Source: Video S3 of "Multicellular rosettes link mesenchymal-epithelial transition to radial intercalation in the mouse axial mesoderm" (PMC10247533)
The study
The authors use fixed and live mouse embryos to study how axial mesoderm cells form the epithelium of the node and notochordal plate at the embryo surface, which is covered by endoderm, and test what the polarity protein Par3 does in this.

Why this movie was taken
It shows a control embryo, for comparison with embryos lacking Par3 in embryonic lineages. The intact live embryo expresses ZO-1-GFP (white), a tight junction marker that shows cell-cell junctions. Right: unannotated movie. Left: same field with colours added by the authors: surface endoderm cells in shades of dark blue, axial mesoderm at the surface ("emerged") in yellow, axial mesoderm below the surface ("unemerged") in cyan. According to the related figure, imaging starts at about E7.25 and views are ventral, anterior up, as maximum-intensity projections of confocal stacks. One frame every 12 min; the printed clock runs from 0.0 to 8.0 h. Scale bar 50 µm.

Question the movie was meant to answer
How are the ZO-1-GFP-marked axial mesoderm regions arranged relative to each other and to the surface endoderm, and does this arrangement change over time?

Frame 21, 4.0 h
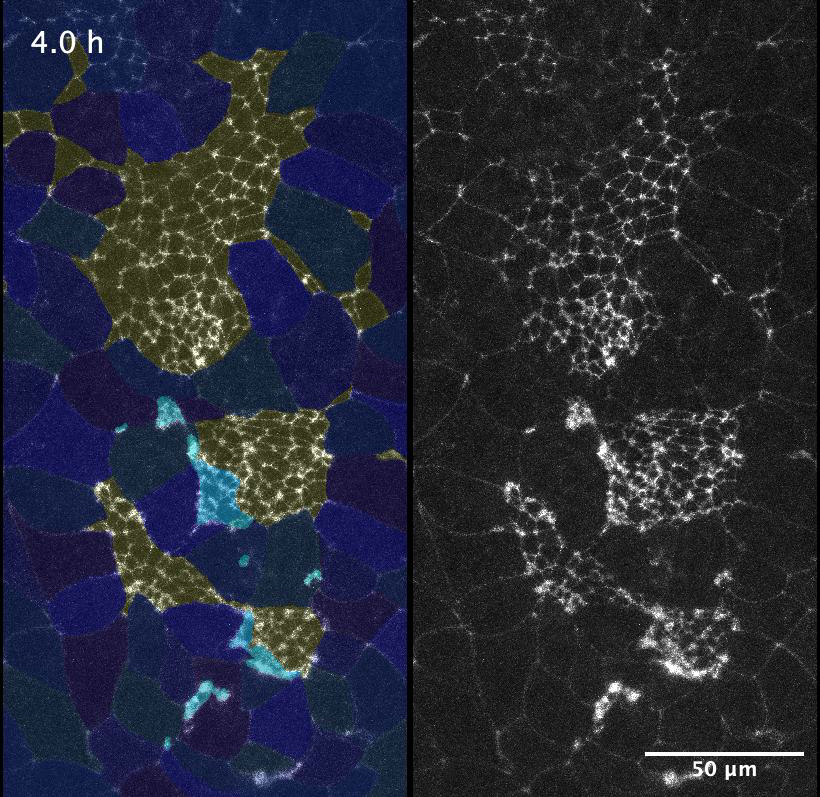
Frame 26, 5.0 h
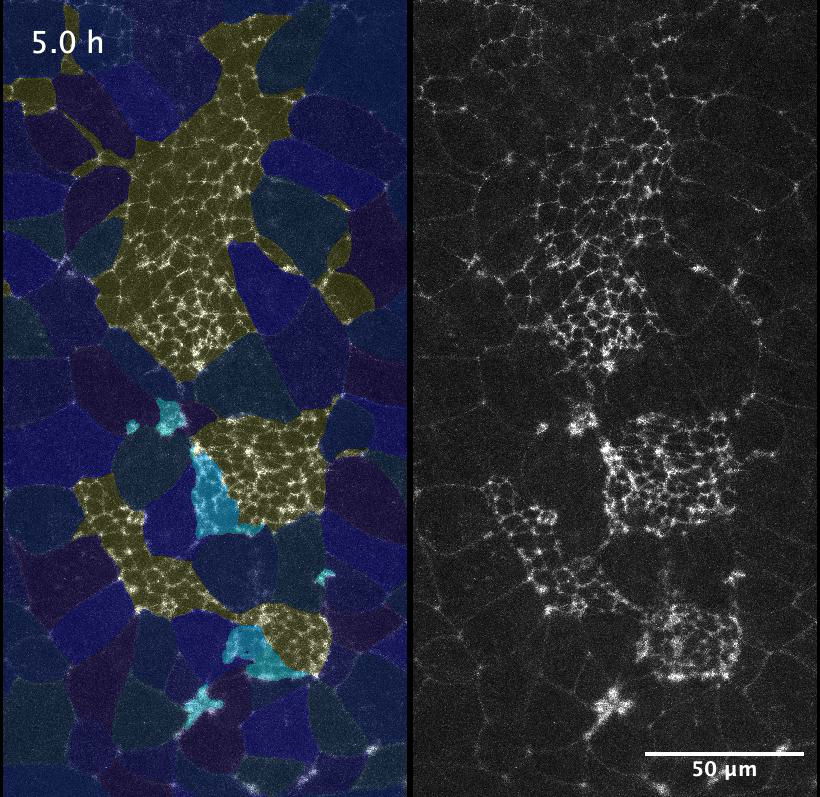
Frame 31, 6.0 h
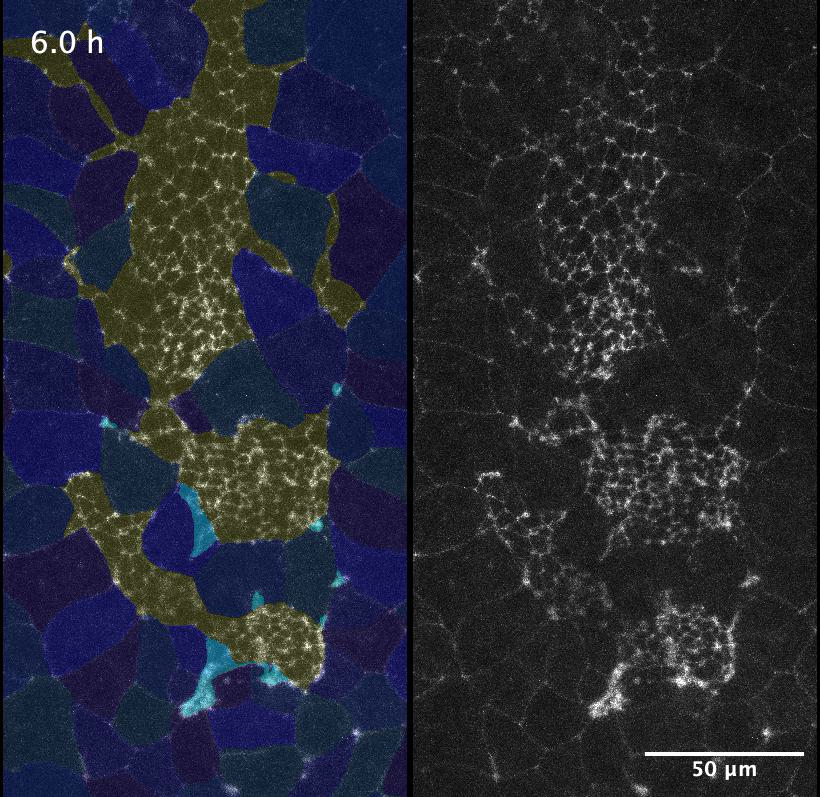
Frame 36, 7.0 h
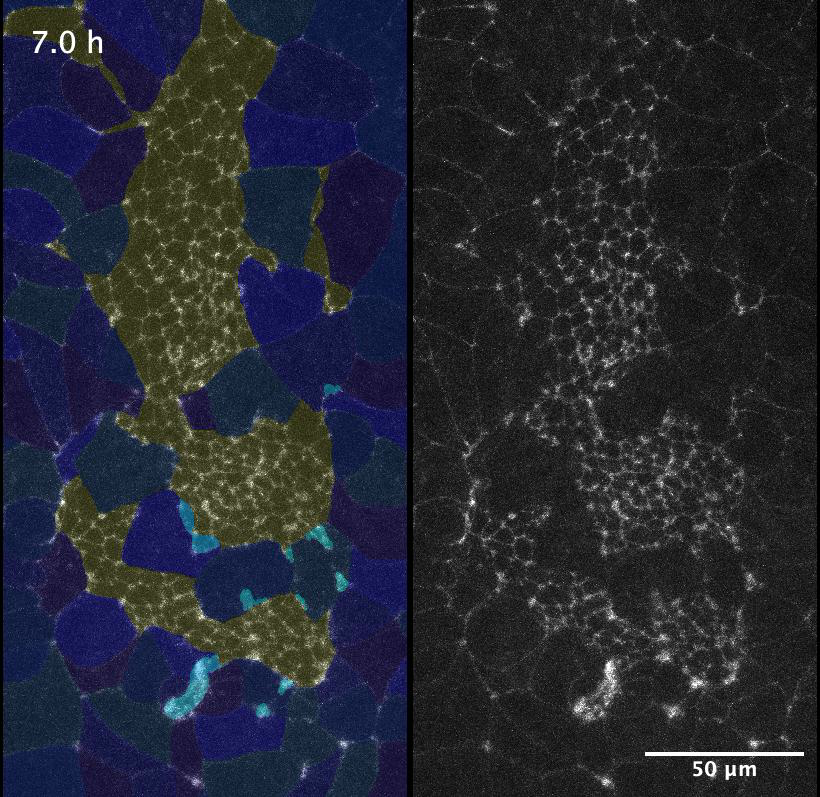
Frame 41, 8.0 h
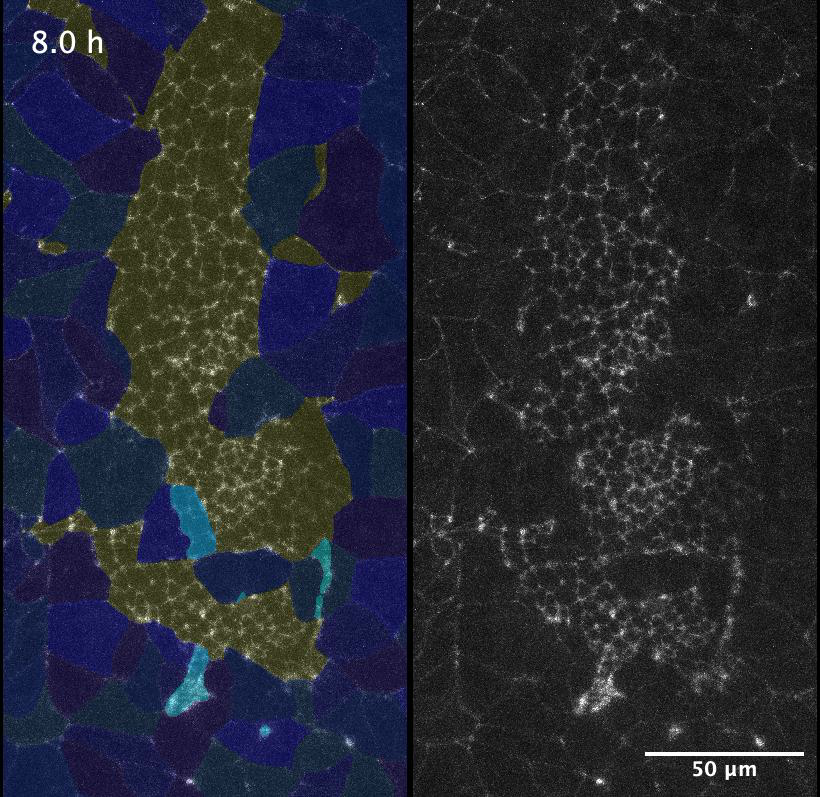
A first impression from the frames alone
The midline bridge surfaces as its covering endoderm cell collapses and two cells reappear on either side. The covering cell's visible area collapses between 4.8 and 5.6 h. At 5.8 h two separate cells flank newly exposed axial mesoderm, and the link persists and widens. Mitotic rounding of an endoderm cell could open a temporary gate that axial cells occupy and keep (inference). Axial cells splitting the visible surface of one cell, or pushing endoderm aside, are alternatives.

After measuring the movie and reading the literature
Some buried cells surface at dividing endoderm cells
In 3 of 5 surfacing events followed in two mouse embryos, buried axial mesoderm reached the surface as the endoderm cell covering it shrank and was replaced by two cells, probably by dividing; two other events showed no such division, so division is not required and any causal role is untested.

Three limits come first. No nuclei were imaged, nothing was perturbed, and my attempt to measure how often endoderm cells divide failed. Two of five events go against a general rule.

Axial mesoderm clusters form beneath a flat endoderm and must reach its surface. The first reader saw the endoderm cell over one cluster collapse, two cells replace it, and the cluster surface between them.

This is there. The covering cell falls from about 555 to 79 µm² in 48 minutes, then reads about 253 µm² as two cells and 400 µm² within another hour. Correcting for overlay leaves a fall of about 65%; a neighbour stays steady. The surface link appears at 5.8 h, 2.2 µm wide, and reaches 24 µm. But the annotated cell already shows as two pieces from frame 6, and a subsurface link is hinted at before the steep contraction. So contraction precedes exposure, not the buried link.

Mitosis is the likeliest cause of the shape change. A blue cell away from any new emergence contracts similarly and becomes two cells.

In S2, a second control embryo, two sites show the same. At site A two rounded cells meet at a bright point in unannotated ZO-1 just before axial cells appear. At site B a cell falls from 361 to 70 µm², two follow, and the patch lies between them, though its area dips before growing.

I then looked for events without division. The posterior S3 rosette opens at a vertex whose surrounding cells do not visibly split, and a small S2 patch opens between two unrelated cells. S1 shows one rosette emerging without a clear division. The count is therefore 3 of 5 in the two annotated embryos, plus 0 of 1 in S1. Sheets also widen at their margins without division, and other divisions open nothing.

Division may help some clusters surface, coincide with it, or follow from the same pull; these data cannot decide. The source reports endoderm deformation, gaps and tunnels, without a division link in the passages and figures opened (Figs 3, 5, S2, S6). Six searches found none. The nearest opened paper shows intestinal neighbours wedging between daughters; passage of a buried group of another germ layer is what remains new.

Next: score divisions beside emerging and matched non-emerging clusters blind, add a nuclear reporter, and block endoderm mitosis.

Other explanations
1) Coincidence with frequent endoderm division: ~35%. For: several divisions elsewhere in S2 without emergence; base rate unmeasured; two emergences without division. Against: at 3 sites the covering cell itself divided within about an hour of exposure.

2) Rosette opening or pull drives endoderm shape, with division secondary or a common cause: ~30%. For: source reports endoderm deformation toward the rosette before gaps; S3 buried link precedes steep contraction; S3 posterior rosette opens with no division. Against: the S3 control division contracts the same way with no new emergence.

3) One undivided cell split by axial cells: ~8%. For: two pieces visible from frame 6. Against: ~65% loss then regain; the raw S2 A figure looks like cytokinesis.

4) Two pre-existing cells in one colour: ~5%. Against: one piece at frames 1-5; both pieces shrink and recover together.

5) Drift, focus or projection: <3%, neighbour steady. 6) Death or extrusion: <3%, area returns as two cells.

Rivals 1-2 concern cause; 3-6 concern whether it is mitosis.

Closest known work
Nearest opened paper: PMC6023609 (passages). Mouse intestinal neighbours wedge between daughters during cytokinesis (18/40 progeny pairs interspersed in vivo); the abstract extends the principle to the early mouse embryo. Same: a non-sister takes the space made by cytokinesis. New here: a buried multicellular group of another germ layer surfaces through a flat covering epithelium at a division.
PMC10247533 (source, passages): same emergence, tunnels and endoderm deformation; no division link found.
Not opened, abstracts only: PMC12274442 (Xenopus apical emergence after calcium transients), PMC6553843 (visceral endoderm divisions in AVE migration), PMC12324399 (mitotic rounding and basal rosettes).

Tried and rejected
'All discrete emergences follow a division' (my first draft, 3 of 3): rejected. The S3 posterior rosette opens from ~64 µm² at 1.4 h to ~200 at 2.6 h at a multicellular vertex, with no surrounding cell seen to collapse or split; it already carried some yellow at the start (32-75 µm² in frames 1-7). The small S2 anterior patch opens at 6.2-6.6 h between two differently coloured cells; one looked rounded at 5.0-6.0 h but was not seen to split.
Division census: tried, failed, so no p value.
Drift or bleaching: rejected. Overlay as full cause: rejected (~65% fall remains). S5 green cluster and S4: not scored. Repeated frames: looked for by eye only.

